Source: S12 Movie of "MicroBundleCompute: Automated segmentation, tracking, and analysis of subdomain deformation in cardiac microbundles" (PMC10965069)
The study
The authors present open-source software that tracks natural image texture by optical flow in label-free movies of beating engineered heart tissue, and test it on synthetic movies and three kinds of culture device.

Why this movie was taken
It is software output for one real sample ("Type 3", Example 6). The tissue was made from human iPSC-derived cardiomyocytes and human mesenchymal stem cells in collagen, seeded in a soft PDMS well with cage-like printed structures on its sides for cell attachment (not labelled in the frames). The grey image is transmitted light (almost all the dataset is brightfield). Dots are tracked points, not cells or a stain; colour is absolute displacement in pixels (purple 0, yellow nearly 4), measured from the first frame of each beat, so it restarts at every beat. The label gives frame and beat number (frame 74, beat 0 to frame 362, beat 4). Type 3 movies were generally taken at 30 frames per second, 4-9 days after seeding. No scale bar.

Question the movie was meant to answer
How does displacement vary across the tissue and over time during each beat?

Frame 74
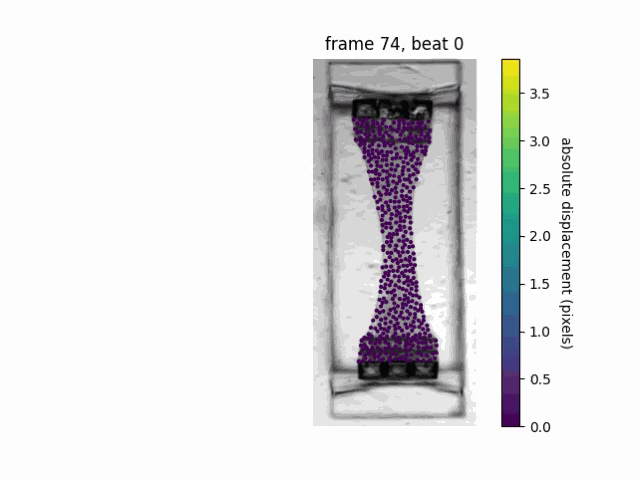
This is a strip of engineered human heart muscle: iPSC-derived cardiomyocytes supply the active force, while mesenchymal stem cells and collagen form the supporting matrix. The strip spans a soft PDMS well and grips cage-like structures at its two ends. In cardiomyocytes generally, an action potential lets calcium in and triggers more release from the sarcoplasmic reticulum; calcium binding to troponin frees actin for myosin, the sarcomeres shorten, and calcium reuptake lets them relax. Gap junctions usually spread excitation from cell to cell, so a small tissue can beat as one. Because the ends are held, local motion depends on which regions shorten more strongly, how stiff each region is, and how far the anchors yield. The tracked points will show how that motion is shared along the strip during each beat.

The tissue has already compacted into a narrow waist flaring toward both anchors, probably because stromal cells pulled the collagen together under end-to-end tension. The well's end edges bow toward the tissue, which fits a resting pull on soft walls, though moulded shape could contribute. All points read near zero displacement, as expected at the start of a beat: this is the reference state, presumably diastole, and zero here does not mean zero tension.

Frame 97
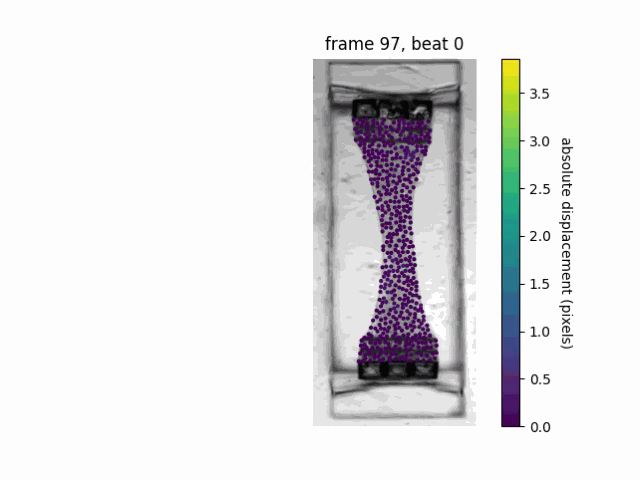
The strip stays mechanically at rest for nearly the whole interval, then may just be starting to contract. At 30 frames per second this is about 0.75 s of quiet, with almost every point near zero, so the tissue holds a steady length between beats and the tracking drifts little. In resting cardiomyocytes, low cytosolic calcium keeps most myosin off actin. Immature iPSC-derived cells often depolarise slowly on their own until they fire, but whether this tissue was paced is not stated.

By frame 97 two small groups of points, one in the flare below the upper anchor and one just below the waist on the opposite flank, have moved by roughly 0.1 to 0.25 pixel, while most others still read near zero. If this is the first shortening, those patches move early, but they need not be where excitation began: they could be more compliant or pulled by neighbouring muscle. So small a shift in one frame could also be tracking noise.

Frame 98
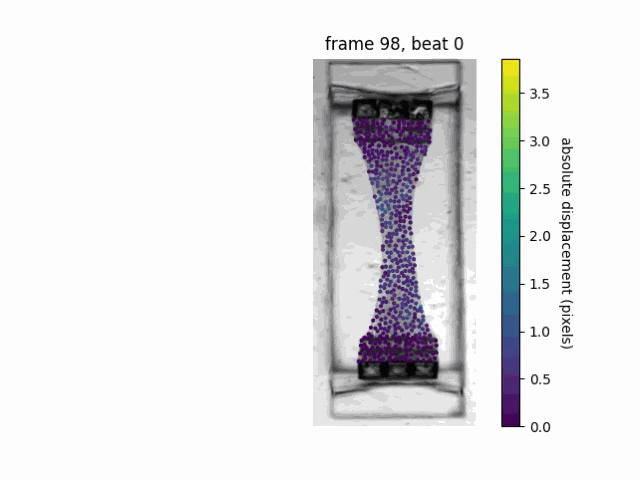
The tissue has started to contract: within one frame (about 33 ms) points along most of the free span shift by roughly 0.5 to 1 pixel, too widespread and coherent for tracking noise. That supports reading frame 97 as the onset, although the flank that moved first is not where motion is now largest. Cytosolic calcium has presumably risen and myosin is pulling on actin in cardiomyocytes throughout the strip. Gap-junction conduction in iPSC-derived heart tissue, typically centimetres per second, could cross a millimetre-scale strip within about a frame, so this movie probably cannot show where excitation began.

The motion is uneven. It is greatest along one flank between the upper flare and waist, and along the opposite flank in the lower flare, while the tissue gripped at both anchors hardly moves. This diagonal pattern suggests uneven shortening or stiffness, perhaps with slight bending, but displacement size alone gives no direction. A single higher point on the lower edge may be a tracking error.

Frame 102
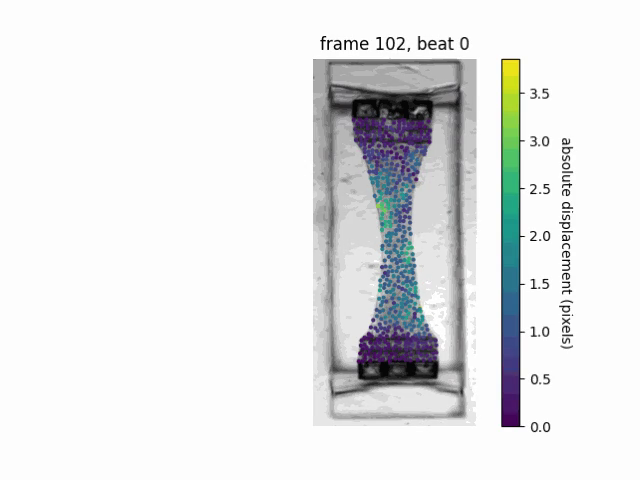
The tissue completes most of its contraction and is approaching peak shortening. Displacement climbs steeply through frames 99 to 101, then barely changes by 102, about 0.17 s after the first hint of motion. The slowing probably means that active myosin force is coming into balance with the stretched matrix and anchors, perhaps as calcium reuptake begins.

The early diagonal pattern has grown rather than travelled. One flank above the waist reaches about 3 pixels, and the opposite flank, from mid-waist into the lower flare, about 2 to 2.5, while muscle directly across from the upper patch lags. Tissue gripped at the anchors stays below roughly half a pixel, so overall shortening is small. If the strip shortened evenly against yielding ends, its ends would move most; here the interior does, so stronger regions are probably stretching weaker ones, with sideways narrowing, bending or shear possibly adding to it. High displacement therefore need not mark the strongest muscle.

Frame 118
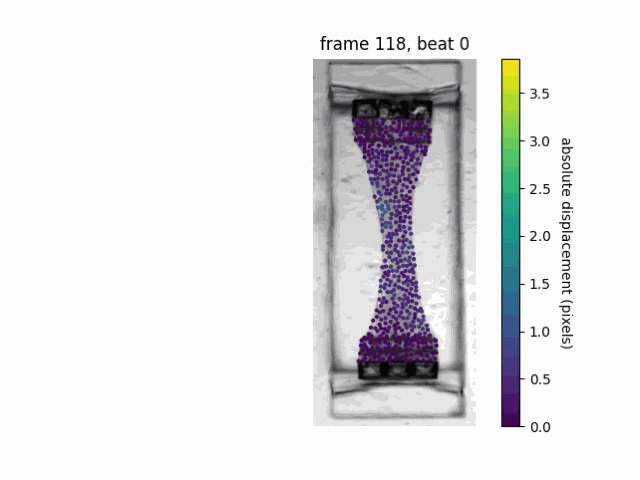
The tissue passes its peak and relaxes in two stages. Shortening holds near maximum for about 0.17 s, topping out around frame 105 with the upper flank patch slightly above 3 pixels. Displacement then halves between frames 105 and 110, slows, and almost stops between 113 and 117 (about 0.13 s) at roughly a third of its peak, before falling again at 118. Calcium is presumably being pumped back into the sarcoplasmic reticulum and out of the cells, so myosin detaches and the stretched collagen and yielding anchors pull the strip back to length. The hold could mean that calcium removal stalls or a little more is released, keeping some myosin attached, but unevenly timed or repeated camera frames would look much the same.

The diagonal pattern fades in place, with no visible relaxation wave, and it keeps its shape through the hold. By frame 118 most tissue is near or below 0.5 pixel, while the upper patch retains about 1. Because that patch moved most, its larger remainder need not mean its cells relax late. The isolated lower-edge point stays high while its neighbours recover, which strengthens the tracking-error reading.

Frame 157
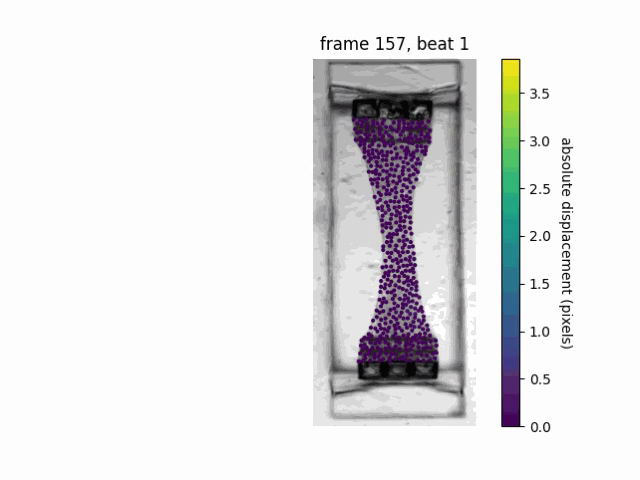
The tissue finishes relaxing and then rests. By frame 124, about 0.2 s after the last note, even the upper flank patch has lost almost all its remaining displacement. Points then stay level through frame 134, still measured against the start of beat 0, with a remainder of about 0.1 pixel in most regions and up to 0.4 at a few points in the lower half. The strip has therefore returned to its starting length to within a few percent of its peak excursion: the stretched collagen and anchors recoiled elastically. So small and flat a remainder is as likely to be accumulated tracking error as lasting deformation.

The reference restarts for beat 1 at frame 135, which sets displacement to zero by definition, but staying there through frame 157 shows real mechanical rest. From first motion to recovery took at most about 0.9 s, and quiet has now lasted at least 1.1 s, so the next contraction will start at least 2 s after the first. Cytosolic calcium is presumably low, with the cells awaiting either spontaneous depolarisation or a pacing pulse; motion alone cannot tell which.

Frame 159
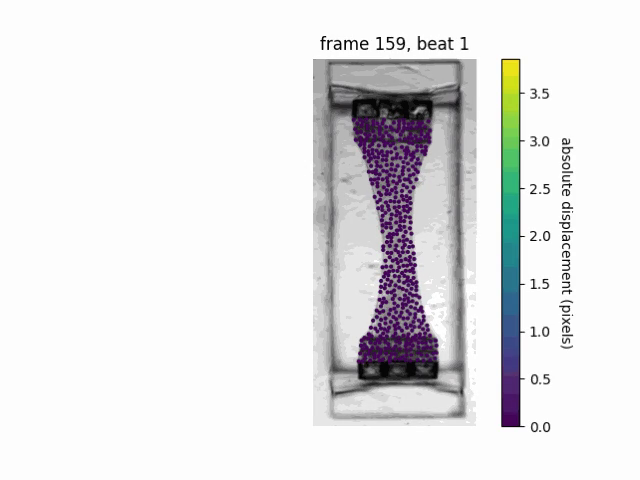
The tissue is still at mechanical rest. Over these two frames, about 0.07 s, the tracked points stay within a few hundredths of a pixel of their resting values from anchor to anchor, and the flank patches that moved most in beat 0 do not stand out. Nothing here yet shows coordinated shortening.

The quiet phase now approaches 1.2 s, and at least 62 frames (about 2.1 s) separate the first onset from the next. Most myosin is presumably still off actin. The cardiomyocytes could already be depolarising or starting to release calcium, because electrical activation precedes shortening by tens of milliseconds in heart muscle generally, but displacement cannot reveal that step.

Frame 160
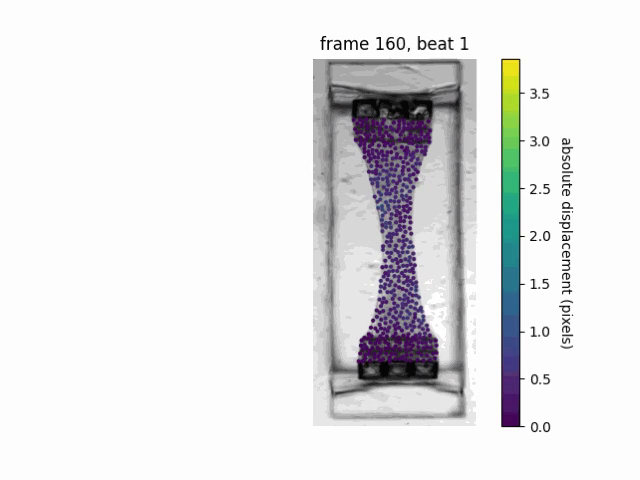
The tissue begins its second contraction: within one frame (about 33 ms), muscle along most of the free span goes from rest to about 0.2 to 0.65 pixel of displacement, while tissue gripped at the anchors barely moves. Cytosolic calcium has presumably risen in cardiomyocytes throughout the strip, letting myosin pull before the matrix and anchors have yielded much.

The diagonal pattern of beat 0 returns at once, with most motion along the flank above the waist and the opposite flank in the lower flare. Its recurrence from a fresh reference points to lasting differences in cell content, alignment, stiffness or attachment rather than tracking noise. No small group leads as at frame 97, but frame 159 was still at rest and 160 is already well under way, so any lead shorter than a frame would have been missed.

This stage lies close to frame 98, giving a beat interval of about 62 frames (2.1 s, roughly 29 beats per minute) if frames are evenly timed. One interval cannot distinguish pacing from spontaneous beating.

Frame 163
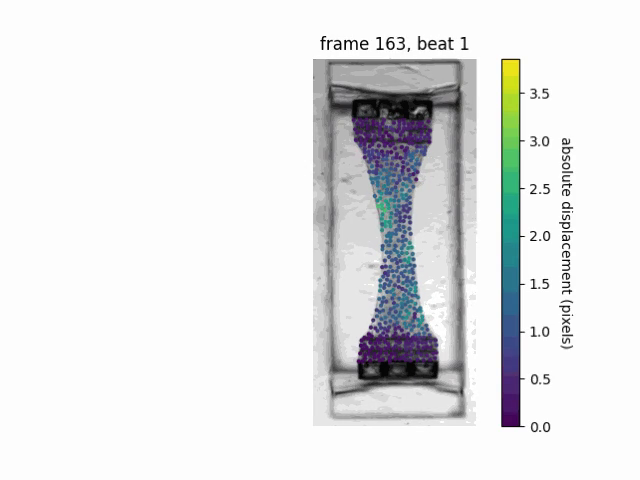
The tissue drives through the steep part of its second contraction: over three frames (about 0.1 s), the flank above the waist climbs from under 1 pixel to about 2.7. The opposite flank, from mid-waist into the lower flare, reaches about 1.5 to 2.2. Calcium-activated myosin is presumably still outpacing the resistance of matrix and anchors, although the upper patch gains most in the first of these frames and less in the next two, perhaps an early sign that force is approaching balance.

Both flanks rise together, so the pattern again grows in place, and tissue at the anchors stays mostly below 0.5 pixel. Muscle across from the upper patch lags again. The companion strain movie of this same tissue and frame shows that both flares shorten lengthwise, by about 1.5 to 2.5%, while the segments above the waist and at the waist lengthen by about 3%. The upper patch and the muscle across from it therefore lie in a stretch of tissue that is being pulled long by stronger or less loaded muscle on either side. High displacement there marks tissue being carried along, and the lagging side is probably not shortening strongly either, though strain was averaged across the width.

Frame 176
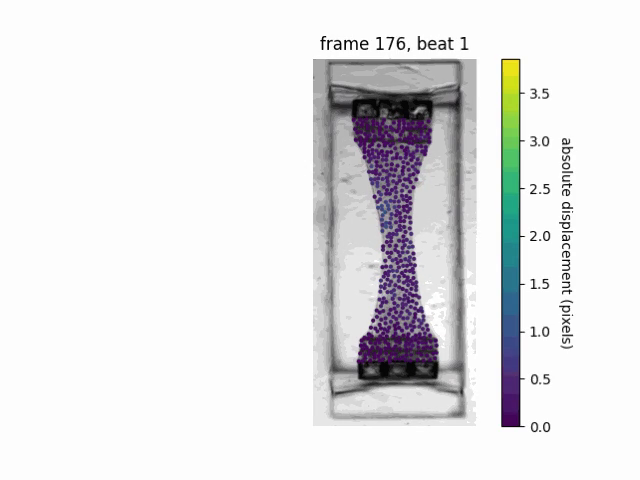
The tissue reaches its second peak and relaxes almost fully. The flank above the waist tops out slightly above 3 pixels at frames 165 to 167, and the opposite lower flank at about 2 to 2.5, much as in beat 0. Similar peaks suggest that calcium release and force recovered between beats.

Displacement is clearly falling by frame 170 and drops steadily from there, as calcium is presumably cleared and the matrix and anchors recoil. Most of the rise took about 0.15 s, while the fall takes about 0.3 s, so relaxation is slower than contraction, as is usual in heart muscle. The hold that interrupted relaxation in beat 0 does not recur: the strip passes the same level without pausing and is as relaxed 16 frames after onset as it was after about 22 in beat 0. That hold was therefore either an occasional event in the muscle or a fault in frame timing, not a fixed property of the tissue.

Both flanks decline together without a travelling front. By frame 176 most points are below 0.5 pixel, while the upper patch retains about 0.5 to 1. The high lower-edge outlier does not reappear, which supports tracking error rather than a persistent local property of the muscle.

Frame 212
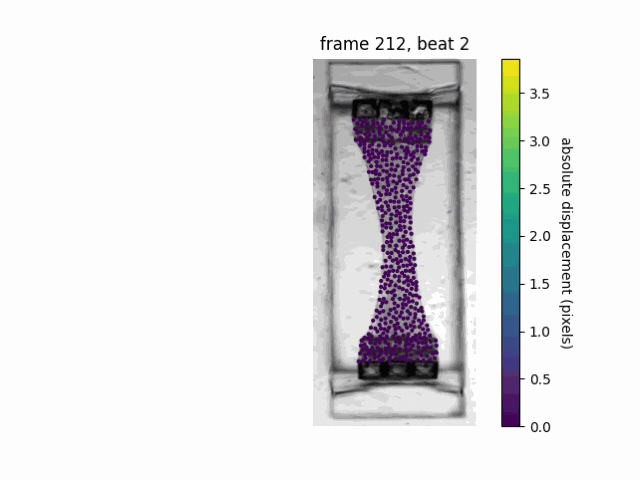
The tissue completes its second relaxation and returns to diastolic rest. The remaining displacement in the flank above the waist has almost gone by frame 182, about 0.2 s after the last note. Nearly all points still read near zero at frame 188, measured against the start of beat 1, so the strip has regained its starting length a second time. Two full recoveries suggest that the matrix and anchors store and return the contraction's work without measurable creep, although much slower remodelling would not show here.

The reference restarts for beat 2 by frame 194, and quiet through frame 212 shows no renewed shortening. Visible motion lasted about 0.7 s of a roughly 2.1 s cycle, so the muscle spends most of its time at rest, presumably with low cytosolic calcium and refilled sarcoplasmic stores. If the rhythm is regular, contraction should begin near frame 222. A match would support regularity, but not separate pacing from a steady spontaneous rhythm.

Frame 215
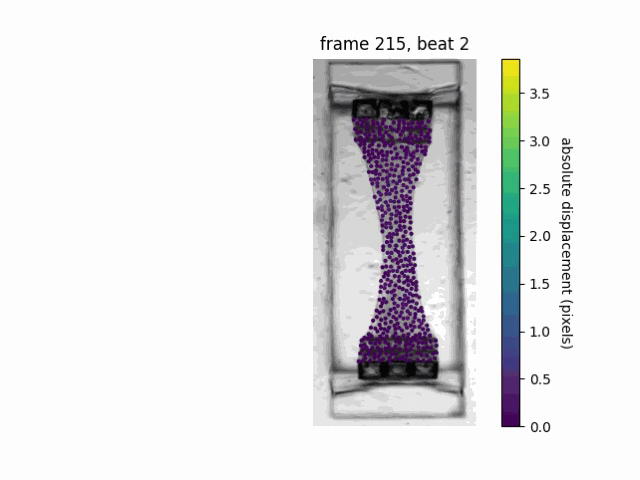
The tissue rests through frame 214 and then begins its third contraction at 215. A faint rise, roughly 0.1 to 0.25 pixel, appears along most of the free span and most in the flank above the waist, while tissue gripped at the anchors stays near zero. The spread along the strip and its likeness to the pattern of both earlier beats make early shortening much more likely than tracking noise.

This onset comes about 56 frames (1.9 s) after the last rather than 62 (2.1 s), earlier than I predicted. The rest itself has not shortened: from almost full relaxation to the next onset takes about 37 frames (1.25 s) both times. The extra frames of the first cycle lie in beat 0's interrupted relaxation. If that hold was real, the muscle kept the same diastolic interval and simply ended beat 0 later, as could happen if pacemaker-like iPSC-derived cardiomyocytes begin drifting toward threshold only after they repolarise. If it was uneven frame timing, the rhythm itself did not change. Cytosolic calcium is presumably just starting to rise, with little myosin force yet.

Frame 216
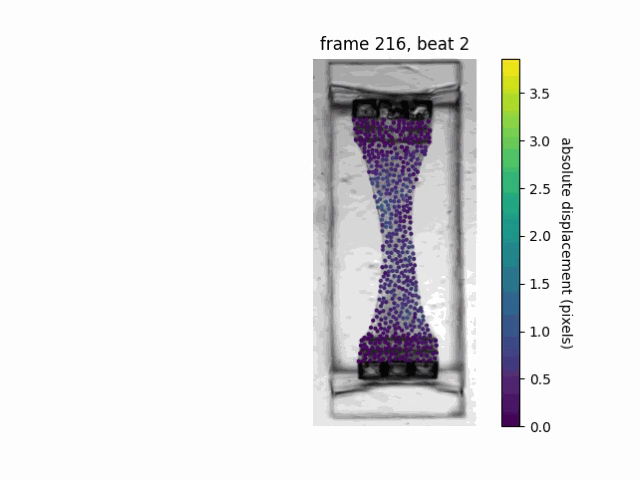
The tissue is now clearly in its third contraction: within one frame (about 33 ms), muscle along the free span moves from barely shifted to roughly 0.3 to 1 pixel, with the largest motion in the flank above the waist. Displacement here is slightly larger than at frame 160, but shortening was already just visible at 215, so this frame catches a slightly later stage and need not mean stronger force.

The diagonal pattern appears from a third fresh reference, with the opposite lower flank at up to about 1 pixel, muscle across from the upper patch lagging and the anchored ends nearly still. This strengthens the case for fixed regional differences.

Matching stages gives intervals of about 62 and then 56 frames (2.1 and 1.9 s). This difference of roughly 10% does not by itself show variable firing, because it nearly equals the length added by the hold in beat 0's relaxation. It could reflect one longer contraction or uneven frame timing as well as a change in when cells reach threshold.

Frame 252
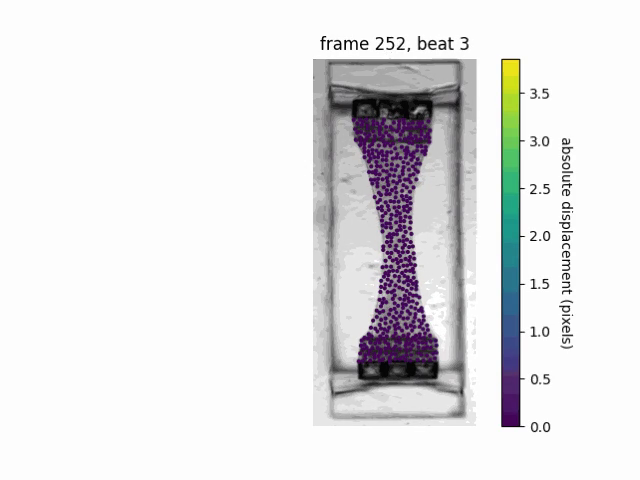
The tissue completes its third contraction and returns to rest. By frame 222, 0.2 s after clear onset, the flank above the waist reaches slightly above 3 pixels and the opposite flank about 2 to 2.5, while muscle across from the upper patch lags and tissue at the anchors barely moves. The shape and size of this peak closely match the earlier two. It followed a rest of the same length as the one before, so full recovery of calcium stores and excitability would be expected and is not tested here.

Relaxation is smooth, as in beat 1, with no hold. By frame 228 the upper patch has fallen to about 1.5 pixels, and by 234 to about 0.5. From 240 to 246 nearly all points read near zero against beat 2's own start, a third elastic recovery apart from a remainder of about 0.1 pixel that could be tracking error. The reference restarts for beat 3 at frame 250, and no new shortening shows by 252. The two earlier intervals would place the next clear onset near frame 272 or 278.

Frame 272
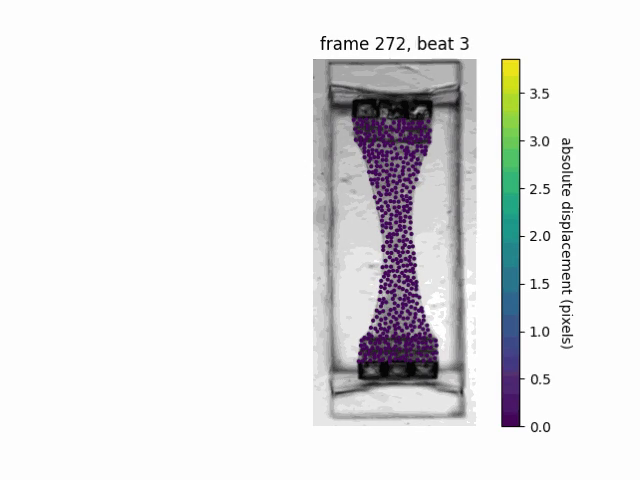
The tissue stays in diastolic rest throughout this interval. From frame 252 to 272, about 0.67 s, points from anchor to anchor remain near zero, and the flanks that lead every contraction do not stand out. Counting from almost full relaxation near frame 235, the quiet now reaches about 1.2 s. Cytosolic calcium is presumably low, with most myosin off actin, while any pacemaker-like cardiomyocytes drift toward threshold unseen, since depolarisation alone moves nothing.

Frame 272 is 56 frames after the clear onset at 216, so an exact repeat of the last interval would already show clear shortening. Its absence makes this cycle longer by at least about a frame, which says little about the rhythm. Measured from relaxation rather than onset, the tissue is not yet late: both earlier rests lasted about 37 frames, and this one has only just reached that length.

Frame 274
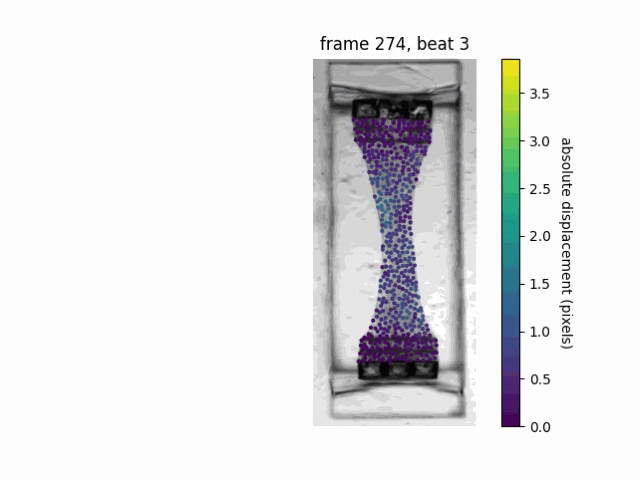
The tissue starts its fourth contraction and accelerates into it. All points rest at frame 272; one frame later the flank above the waist has moved roughly 0.3 to 0.5 pixel and the lower flare shows a weaker shift. By 274 these regions reach about 1 to 1.4 and 0.7 to 1 pixel. The larger second step suggests myosin recruitment is still building as calcium presumably rises. Muscle across from the upper patch lags and the anchored ends barely move, so the diagonal pattern holds from a fourth reference.

The stage seen at frame 216 falls between 273 and 274, making this interval about 57 to 58 frames (1.9 s), within two frames of the last. The 62-frame interval is now the odd one, and the rest before this beat again lasted about 37 frames (1.25 s). Three equal rests fit a steady rhythm, whether spontaneous or paced, with the odd interval arising from the hold during beat 0's relaxation rather than from a late trigger.

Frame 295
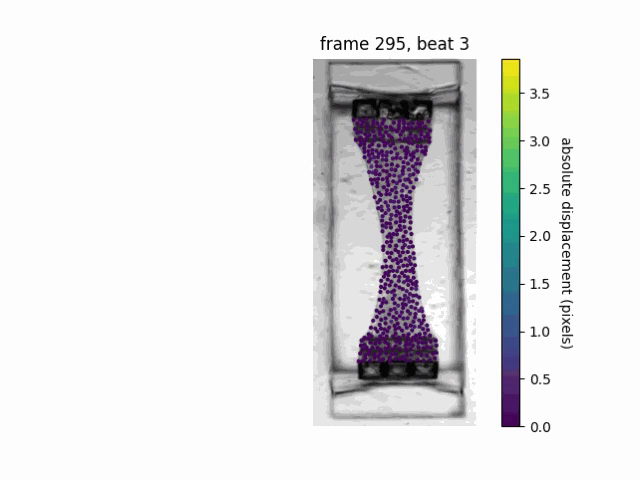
The tissue completes its fourth contraction and returns to rest. By frame 278, about 0.15 s after onset, the flank above the waist reaches about 3 pixels and the opposite flank 2 to 2.6. Both stay high at 281, as myosin force presumably balances the matrix and anchors. Tissue gripped at the upper anchor shifts by roughly 0.3 pixel and at the lower anchor by about 0.2 to 0.25, then both recover, so the two supports yield a little, almost equally, and recoil.

By 284 the upper patch has fallen to about 2 pixels and by 288 to about 1, with both flanks fading in place. Nearly all points are below 0.5 pixel at 292 and near zero at 295, a fourth recovery to starting length. Almost full relaxation comes about 19 frames (0.6 s) after onset, as in beats 1 and 2, against about 25 in beat 0, where the hold intervened. Heart muscle often relaxes faster at shorter intervals, but beat 1 followed the longest interval and relaxed just as fast, so beat rate does not explain the difference.

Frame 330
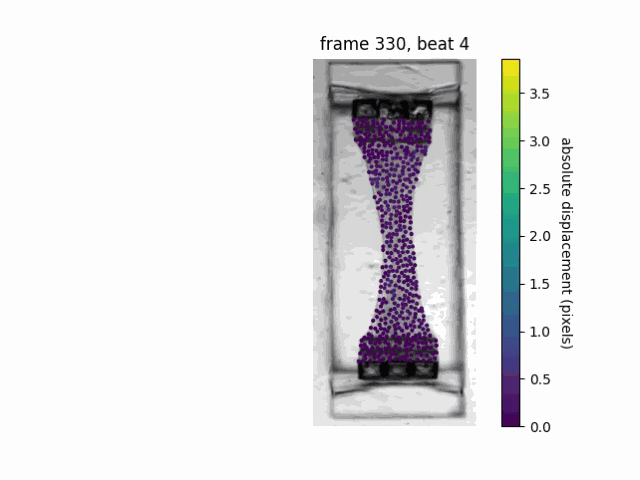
The tissue rests for about 1.3 s, then begins its fifth contraction. It stays near zero through frame 301 and then, after the reference restarts by 307, through 329, showing the same recovery and presumably low cytosolic calcium. By 330 points along most of the free span have shifted by roughly 0.1 to 0.4 pixel, most at the edges of the upper flare and in a patch below the waist; the anchored ends remain nearly still. This spread along the strip makes early shortening much more likely than tracking noise, and myosin is probably just starting to pull.

The stage is slightly later than frame 97 and resembles 215. As at 97, parts of the upper flare and the patch below the waist are a little ahead, but the largest motion is now on the other edge of the flare, and 215 showed no such lead. A small early-moving region is therefore possible but not consistent; compliance could explain it as well as early activation.

From 97 to 330, four cycles average about 58 frames (1.9 s, 31 beats per minute). The last three intervals, 56 to 58 frames, make the first, at 62, the outlier: the rhythm is now fairly steady, which neither spontaneous firing nor pacing can claim alone.

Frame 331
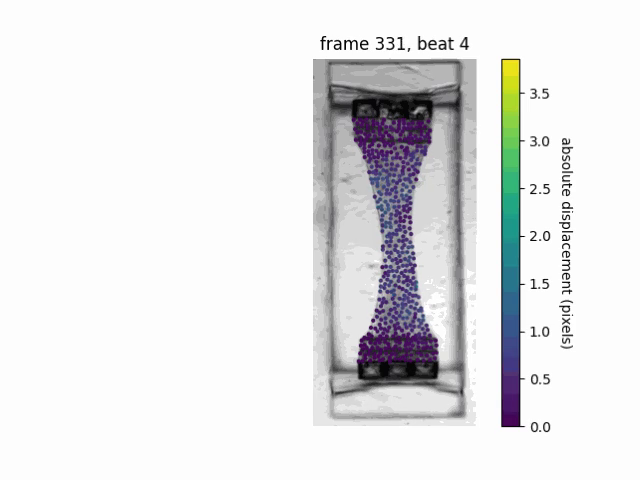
The tissue is now clearly in its fifth contraction, which confirms frame 330 as the onset. In one frame (about 33 ms), the flank above the waist moves from at most about 0.4 pixel to 0.8 to 1, and the opposite flank reaches about 0.5 to 1. Muscle across from the upper patch lags and the anchored ends stay nearly still. Rising calcium is presumably recruiting myosin along the whole strip, and a fifth return of the diagonal pattern supports stable regional differences.

The upper flare keeps rising but is overtaken in absolute motion by the flank above the waist, as between frames 97 and 98. Relative to what each region usually reaches at its peak, the upper flare and the flank below the waist are slightly further along, at about 40% against 32% for the upper patch. So small a lead, well under a frame, fits early shortening in the flare, compliant tissue pulled by its neighbours, or simply a different shape of rise in muscle that is mainly being carried along.

This stage falls between those at 273 and 274, so the latest interval is again about 57 to 58 frames (1.9 s).

